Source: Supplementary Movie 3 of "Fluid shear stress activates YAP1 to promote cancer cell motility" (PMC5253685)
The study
The authors culture human prostate cancer cells on soft, collagen-coated PDMS in microfluidic channels, with or without a steady flow of medium, and ask how the frictional force of flow (wall shear stress) affects cell movement and the transcriptional co-activators YAP1 and TAZ.

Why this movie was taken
It is the static (no flow) condition, paired with a movie of cells under 0.05 dyne/cm2. PC3 cells were transfected with 8xGTIIC-DsRed-Monomer, in which TEAD-binding elements drive a red fluorescent protein, so fluorescence reports YAP1/TAZ-TEAD transcriptional activity. Colours are a rainbow lookup table applied to this one channel and code intensity; they are not separate markers. Single panel, no printed clock or scale bar. Methods: one image every 5 min for 16 h, which fits the 193 frames; the caption instead says 5 h, so the true duration is uncertain.

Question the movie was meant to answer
Does reporter fluorescence in cells kept without flow change over time, and if so when and in which cells?

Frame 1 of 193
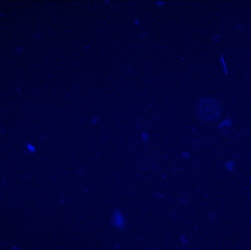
These PC3 prostate cancer cells sit on soft, collagen-coated PDMS in still medium, and most have little accumulated product from YAP1/TAZ-TEAD transcription. From other work, LATS kinases phosphorylate YAP1 and TAZ and hold them in the cytoplasm or send them for degradation. Actomyosin tension, spreading and adhesion to stiff matrix oppose this, letting the co-activators enter the nucleus and bind TEAD on DNA. Soft substrate should therefore favour low activity, and the paired experiment asks whether the friction of flow raises it. This movie shows what the cells do without that push.

The reporter starts near the bottom of the intensity scale. One small, compact cell is the brightest, a larger elongated cell has a weaker, diffuse signal, and a few others, including a thin spindle-shaped object that may be a cell, barely exceed background. Untransfected or silent cells cannot be seen, so cell number is unknown. The differences between cells could reflect YAP1/TAZ activity, but unequal plasmid uptake, cell thickness and focus are equally plausible.

DsRed-Monomer must be transcribed, translated and matured before it glows, and it probably persists for many hours. Brightness thus records past promoter activity, and any rise would lag behind YAP1/TAZ activation.

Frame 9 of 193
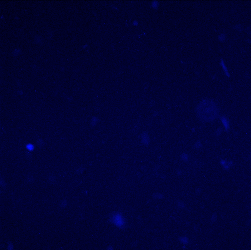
The cells are remodelling their shape without flow, but none shows a convincing rise in YAP1/TAZ-TEAD output. The brightest cell shortens gradually from an oval to a nearly round body, and its core brightens by about a fifth. Its footprint hardly shrinks, so packing alone may not explain this; a thicker cell sitting better in focus or a small amount of new DsRed both fit, and its total signal rises by 15% at most. Actomyosin contraction with loss of adhesion probably drives the rounding; entry into mitosis is possible, but no chromosomes are labelled. The cell in the middle of the field does the reverse, growing broader and dimmer while its total signal stays about the same, as expected if it spreads and thins.

The cell beside the large faint disc withdraws its pointed extension and elongates in a new direction, so protrusion and retraction continue without shear to cue them. The spindle-shaped object shifts slightly but barely changes form, leaving its identity open. The interval is about 40 min at 5 min per frame, probably short for new reporter to accumulate, so flat brightness does not yet exclude recent YAP1/TAZ activation.

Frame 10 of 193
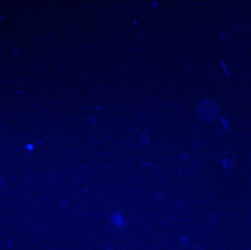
The cells show no credible change in YAP1/TAZ-TEAD output over this single interval, about 5 min on the Methods timing. The round cell registers slightly brighter at its centre, but the cell-free substrate around it brightens too, most strongly toward the lower part of the field. A promoter response would raise signal inside transfected cells, and transcription, translation and DsRed maturation could hardly deliver it everywhere in one step. A change in illumination, medium fluorescence or focus is more likely; faint specks and the ring within the large disc also sharpen, favouring at least some focal shift. Later brightness therefore has to be judged against nearby background.

The brightest cell stays rounded, with no sign of division or respreading. The cell beside the disc and the spindle-shaped object largely keep their outlines, so the slower remodelling seen earlier makes little visible progress here.

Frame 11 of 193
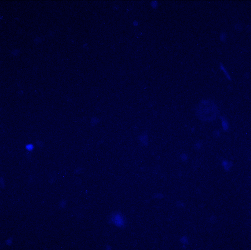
The cells show no change in YAP1/TAZ-TEAD output. The brightening of the previous frame reverses in one step, in the cell-free substrate and at the centre of the round cell together. Long-lived DsRed could not be made and cleared that fast, so this supports the earlier reading of an illumination, medium or focus change. The round cell stays compact and undivided, still the strongest reporter signal.

Shape changes continue without flow. The cell beside the large disc draws in its tapered lower end and becomes a blunter oval, consistent with actomyosin retracting a weakly attached protrusion, although refocusing could exaggerate this. The spindle-shaped object shifts lengthwise and tilts slightly while staying straight. That could be a migrating elongated cell or a stiff, loosely held fibre that drifts; bending, branching or spreading would argue for a cell, and none is visible yet.

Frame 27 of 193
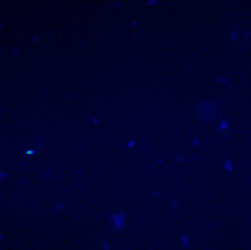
The brightest cell's reporter core climbs in a sustained, cell-specific way, but most of the climb comes from packing. Over about 80 min (Methods timing) its core brightens by roughly half and levels off near the end, while nearby substrate does not brighten, so the earlier illumination flicker cannot explain it. Over the same time the cell narrows from a round body to a small, dense oval as it creeps along, losing nearly a fifth of its footprint. Its total signal rises only about 10 to 15%, so new DsRed from YAP1/TAZ-TEAD transcription can account for a small part at most; a contracting or dying cell could look the same. It has not divided.

The middle cell reverses its earlier spreading: it draws in, shifts about a cell length and becomes compact and more than twice as bright at its core, with almost no change in total signal, again linking brightness to shape. The cell beside the large disc also rounds up and brightens. Motility therefore persists without flow, while the large lower cell stays in place at similar intensity.

The spindle-shaped object rotates, bends and fades, which favours a thin cell over a stiff fibre, though a flexible strand remains possible.

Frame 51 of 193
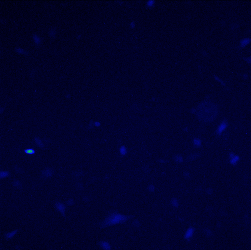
YAP1/TAZ-TEAD reporter begins to accumulate in many cells without flow. Over about 2 h (Methods timing) the field's combined cell signal grows by about half, and several of the dimmest cells, including ones near the edges, roughly double their total DsRed while they travel and change shape. The stationary disc and the cell-free substrate do not brighten, so illumination cannot explain it. Because DsRed must be made and matured first, the promoter was probably active earlier; steady expression after transfection would look the same.

The brightest cell shows why core brightness alone misleads. Its core stays almost level as it swivels and briefly rounds, but its footprint grows slightly and its total signal rises by about a fifth. It neither spreads nor divides, and that long a compact state makes ordinary mitosis less likely, leaving weak adhesion or stress.

The cells also polarise and crawl. The large lower cell, previously blunt, draws out into a broad body with tapered ends, and the cell beside the disc re-elongates, fitting protrusion that pulls against collagen adhesions while actomyosin drags the rear. The large lower cell keeps about the same total signal as it lengthens. The spindle-shaped object rocks about one spot and straightens again, so my lean toward a cell was premature.

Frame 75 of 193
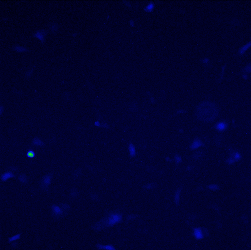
The rise in YAP1/TAZ-TEAD reporter without flow continues and is widespread, with the dimmest cells gaining most in proportion. Over about 2 h (Methods timing) the field's combined cell signal grows by about two fifths. One faint cell in the lower right of the field gains severalfold as it elongates, and a cell below the disc becomes broad and wedge-shaped while its total signal rises by about 70%. Spreading should thin the DsRed, so added reporter is the likeliest explanation; it would report promoter activity from earlier. Movement into focus could help individual cells, but the stationary disc and empty substrate hardly change.

Shape still modulates brightness on top of this. The cell beside the disc rounds early and stays compact and brighter. Nearer the right edge, a lobed patch, probably two or three cells pressed together, compacts and brightens, then spreads and dims with little change in total signal. Such reversals suggest changing adhesion and contractility rather than loss of stable DsRed.

The brightest cell rounds from its tapered form and stays round, undivided and nearly stationary, yet its core and its total signal both climb by about 15%, so it is still accumulating reporter. The middle cell migrates and elongates again, so motility continues without shear.

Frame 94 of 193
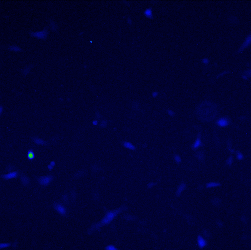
YAP1/TAZ-TEAD reporter keeps accumulating across the field without flow, while the first cell to brighten begins to level off. Over about 95 min (Methods timing) combined cell signal rises by about 30%. The faint lower-right cell doubles its total as it stretches, and a broad cell below the brightest one nearly doubles while widening, so neither gain needs packing. The upper of two faint cells left of the disc becomes compact, but its total signal also more than triples, so concentration does not suffice there. The brightest cell adds only about 5%.

The large lower cell extends into a long bipolar spindle, and the wedge-shaped cell below the disc draws out a narrow process, probably through continued protrusion and traction on collagen. Near the right edge, the lobed patch separates into two main bodies that move apart with no change in total signal. They could be daughters, but the patch was lobed from the start, so neighbouring cells parting is likelier.

The brightest cell briefly puts out a small bulge, then becomes oval; it has not divided. A lobed cluster appears beside the broad cell within one frame (5 min), shifts for two more frames, then settles nearby as two touching round bodies. That is too fast for reporter synthesis; drifting fragments or detached cells landing are plausible, but their source is not visible.

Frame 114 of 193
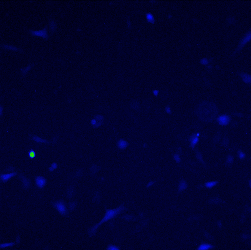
YAP1/TAZ-TEAD reporter continues to build up in most visible cells without flow over about 100 min (Methods timing), though not in all. Combined cell signal rises by about a fifth: the lower-right cell gains more than half, while the broad cell below the brightest one and the wedge-shaped cell below the disc each gain about a third. The brightest cell has stopped gaining, its total signal flat as it stays oval and undivided. Either its promoter output has fallen to match DsRed loss or bleaching, or its supply of plasmid or protein synthesis is spent; the movie cannot separate these.

The middle cell retracts from an elongated form to a round one, and the broad cell also rounds up, probably as contractility outpaces adhesion. The middle cell barely brightens as it rounds, and its projected area hardly changes, so compaction does not always raise signal. The large lower cell's trailing process thins into a narrow tail, still anchored at its far end.

The spindle-shaped object disappears within a single frame late in the interval, which favours a loose strand that floated away over an adherent cell. A bright point passes to the left of the disc and then lodges at the tip of the wedge-shaped cell below it; this mobile speck is probably debris, not promoter-driven DsRed. The two-bodied cluster stays put, so it now seems settled.

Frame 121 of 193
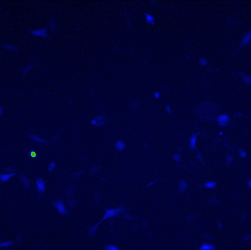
The PC3 cells keep crawling and reshaping without flow, and several still gain YAP1/TAZ-TEAD reporter over about 35 min (Methods timing). The lower-right cell and the broad cell below the brightest one each add roughly 15% to their total signal, continuing the slow climb; the gain reports earlier promoter activity. The large lower cell shows front and rear most clearly: its body shifts toward the broader end while the trailing process thins to a thread, its tip still a faint patch in place. That fits traction at the front pulling against a rear adhesion that has not released, so the soft collagen surface still supports firm attachment.

The wedge-shaped cell below the disc narrows into an elongated form, and the broad cell, recently rounded, elongates again, so its rounding was reversible rather than a sign of death or division. The bright point leaves the wedge-shaped cell's tip and travels well away, supporting the debris reading.

The brightest cell becomes rounder and its core reads about 10% higher, well outside its frame-to-frame variation. Its total signal hardly changes, so the cell is packing the DsRed it already has more tightly, not adding to it. It remains undivided.

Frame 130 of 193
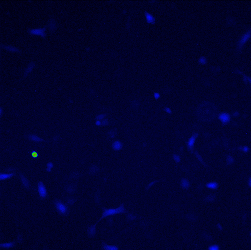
The PC3 cells keep reshaping and crawling without flow over about 45 min (Methods timing), while the build-up of YAP1/TAZ-TEAD reporter pauses in most of them: combined cell signal stays level. The broad cell below the brightest one is an exception. It lengthens, moves away from that cell and gains close to a tenth in total signal without shrinking its footprint, so narrowing is not the whole explanation.

The large lower cell reorganises its front: the leading edge widens and hollows between pointed corners, probably as actomyosin pulls between separate adhesions. Its rear thread fades but still reaches the anchored patch, so that adhesion has not visibly released. A cell at the upper right edge differs, losing its long tail and becoming blunter, as expected if its rear detached and retracted.

The brightest cell stays round, undivided and level in both core and total signal, drifting only slightly. The two-bodied cluster near it pivots slowly but stays joined, so it still seems settled; loose fragments or weakly attached cells both fit. A faint patch appears beside a separate group of three rounded bodies and shifts toward the middle cell within one or two frames, too fast for reporter synthesis, so drifting debris is likelier.

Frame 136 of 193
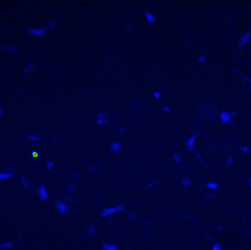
The PC3 cells keep adjusting their adhesions without flow over about 30 min (Methods timing), and a few resume gaining YAP1/TAZ-TEAD reporter. The lower-right cell and the upper small cell left of the disc each add about 15% to their total signal. The broad cell below the brightest one adds about a tenth, with a brighter core and no loss of footprint, so its gain is not only narrowing. That cell also shows the clearest polarity: it shifts further from the brightest cell while its near end draws out into a point, probably a rear still held to collagen as the body advances. The large lower cell keeps its hollowed front and its anchored rear thread, with little net advance, suggesting that front traction and rear adhesion are nearly balanced.

The brightest cell turns from round to slightly oval and irregular while its reporter stays level, so the gains elsewhere are not an illumination change. Cortical contraction could cause the irregular outline; it has not divided or spread.

The faint patch near the middle cell moves on a little and becomes speckled, as drifting debris might, while the two-bodied cluster shifts slightly as a unit, so its bodies are probably joined.

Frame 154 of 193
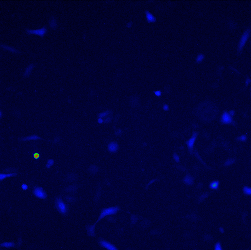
Two PC3 cells round up without flow over about 90 min (Methods timing), against a continuing slow rise of YAP1/TAZ-TEAD reporter in the rest of the field, whose combined signal grows by about a fifth. The elongated lower-right cell shortens late in the interval; its core climbs by more than a third but its total by only about a sixth, so packing and new DsRed both contribute. A faint elongated cell near the broad one below the brightest cell collapses within about 15 to 20 min into a small, bright sphere. Its core triples while its total rises by a fifth at most, so this is almost entirely concentration. Lost adhesion, entry into mitosis or early death could each cause this rounding; neither cell has divided.

The broad cell withdraws its pointed end and becomes oval, so the rear I inferred did not stay anchored. The large lower cell loses its hollowed front as its leading corners draw in, leaving a fine strand toward a dim neighbour, while its rear thread still holds: front adhesions probably let go first.

The brightest cell stays compact and undivided. Its core rises further while its total does not change, consistent with continued shrinkage of a cell that no longer gains reporter.

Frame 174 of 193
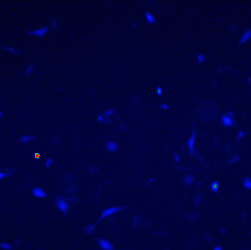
Loss of the small sphere near the broad cell below the brightest one now makes death more likely than mitosis. It stays bright for about 50 min (Methods timing), with its DsRed gathering into an uneven bright spot on one side, then fades in place within about 15 to 20 min to a faint trace, with no daughters seen. Its outline lingers as a dim disc while most of the signal goes, which fits soluble DsRed leaking through a ruptured membrane better than a whole cell lifting off. Neither means that YAP1/TAZ-TEAD transcription stopped.

The upper of two small cells left of the disc swings from a pointed, wider form into a narrow oval, and its core brightens in step. That step favours concentration, but its total signal also grows by about a fifth over the interval, so it is still accumulating reporter as well. The lower-right cell gains about a tenth in total at the same footprint as its lower end extends again, so modest accumulation is the better reading there.

The brightest cell's core also reads about 5% higher, but its total does not rise, so tighter packing explains it; it neither divides nor spreads. The large lower cell re-extends its front while its rear thread still holds, so protrusion recovers without flow.

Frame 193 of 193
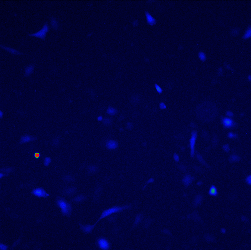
The PC3 cells finish with their combined YAP1/TAZ-TEAD reporter levelling off, though they still change shape without flow over this last 95 min or so (Methods timing). Some cells add a little: the lower-right cell's total rises by nearly a tenth as it becomes teardrop-shaped and creeps, its core fluctuating but slightly brighter at the end, and the broad cell below the brightest one also edges up. The upper small cell left of the disc brightens early at its core, then dims as it stretches, while its total keeps rising slightly, so shape explains the core's swings. Promoter output and reporter loss may be nearing balance, but cells leaving at the edges also lower the sum.

The wedge-shaped cell below the disc straightens into a narrow rod, and a faint cell near the right edge condenses into a small body, probably through contraction. The patch at the end of the large lower cell's thread becomes angular, with its own pointed corner. It may be a dim neighbouring cell or an active cell end, so I was too confident in calling it a passive rear adhesion.

The brightest cell remains compact and undivided, its core steady and its total drifting down by a few percent.

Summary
In these PC3 cells, YAP1/TAZ that reaches the nucleus and binds TEAD drives DsRed production. Because DsRed probably persists for hours, brightness roughly sums past promoter activity. Without flow, the cells kept crawling, polarising and rounding for about 16 h (Methods timing; about 5 h by the caption).

For about the first 2 h the field's combined cell signal was nearly flat and core brightness mostly followed shape. From about frame 27 it climbed steadily, reaching roughly six times its starting value by frame 174, then levelled off. Clearly visible objects rose from about 8 to 38. The brightest compact cell behaved differently: its total signal roughly doubled by frame 94 (about 7.75 h) and then stopped, while its core kept brightening because the cell shrank.

Contraction concentrated reporter in some cells. One elongated cell collapsed into a bright sphere and faded in place between frames 164 and 170, probably by death.

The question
Yes: fluorescence rises without flow, slowly and unequally. The brightest compact cell gains first, from the early frames to about frame 94. Most dim cells then gain severalfold from frame 27 onward; the lower-right cell, the wedge-shaped cell, the broad cell below the brightest one and the cell beside the disc are clear cases. The gains occur in total signal, not only in cores, and in cells that are spreading as well as rounding. Cell-free background dips by about a fifth and returns, and the stationary disc dims, so illumination does not explain the rise; focus could affect single cells.

The movie shows reporter increasing, but steady promoter activity or continuing expression after transfection would also accumulate DsRed, so it cannot show rising YAP1/TAZ activity. It does set the baseline for flow: measured the same way, the paired movie under 0.05 dyne/cm2 starts at a similar level, rises about 17-fold and is still climbing at its end. That is one field each. In prostate cancer cells, flow has been reported to cause activating dephosphorylation of YAP (PMC9065582).

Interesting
1. The strongest reporter cell stays compact and undivided throughout, and stops gaining halfway while dimmer cells continue. Spreading normally favours YAP1/TAZ activity, so this cell may carry more plasmid, may have been active earlier and since switched off, or may be stressed. The halt is clear; the cause is not. Test with a constitutive second reporter, a TEAD-site mutant, YAP1/TAZ staining and z-stacks.

2. The large lower cell's trailing process thins to a thread ending in a patch that persists and becomes angular (frames 94, 136, 193). The patch begins as the tip of the cell's own tail, which favours a retraction fibre with an anchored or active cell end over a separate dim neighbour. I am confident of the thread, less sure of its nature. Test with membrane, nuclear and paxillin labels, or by cutting the thread with a laser.

3. Total reporter rises in cells that spread, elongate or round, so accumulation does not visibly depend on shape over these hours. Long-lived DsRed could hide a real link by averaging it out. Confidence is moderate. Test with a destabilised reporter, tracking cell area and total, rather than peak, fluorescence, with and without ROCK inhibition.

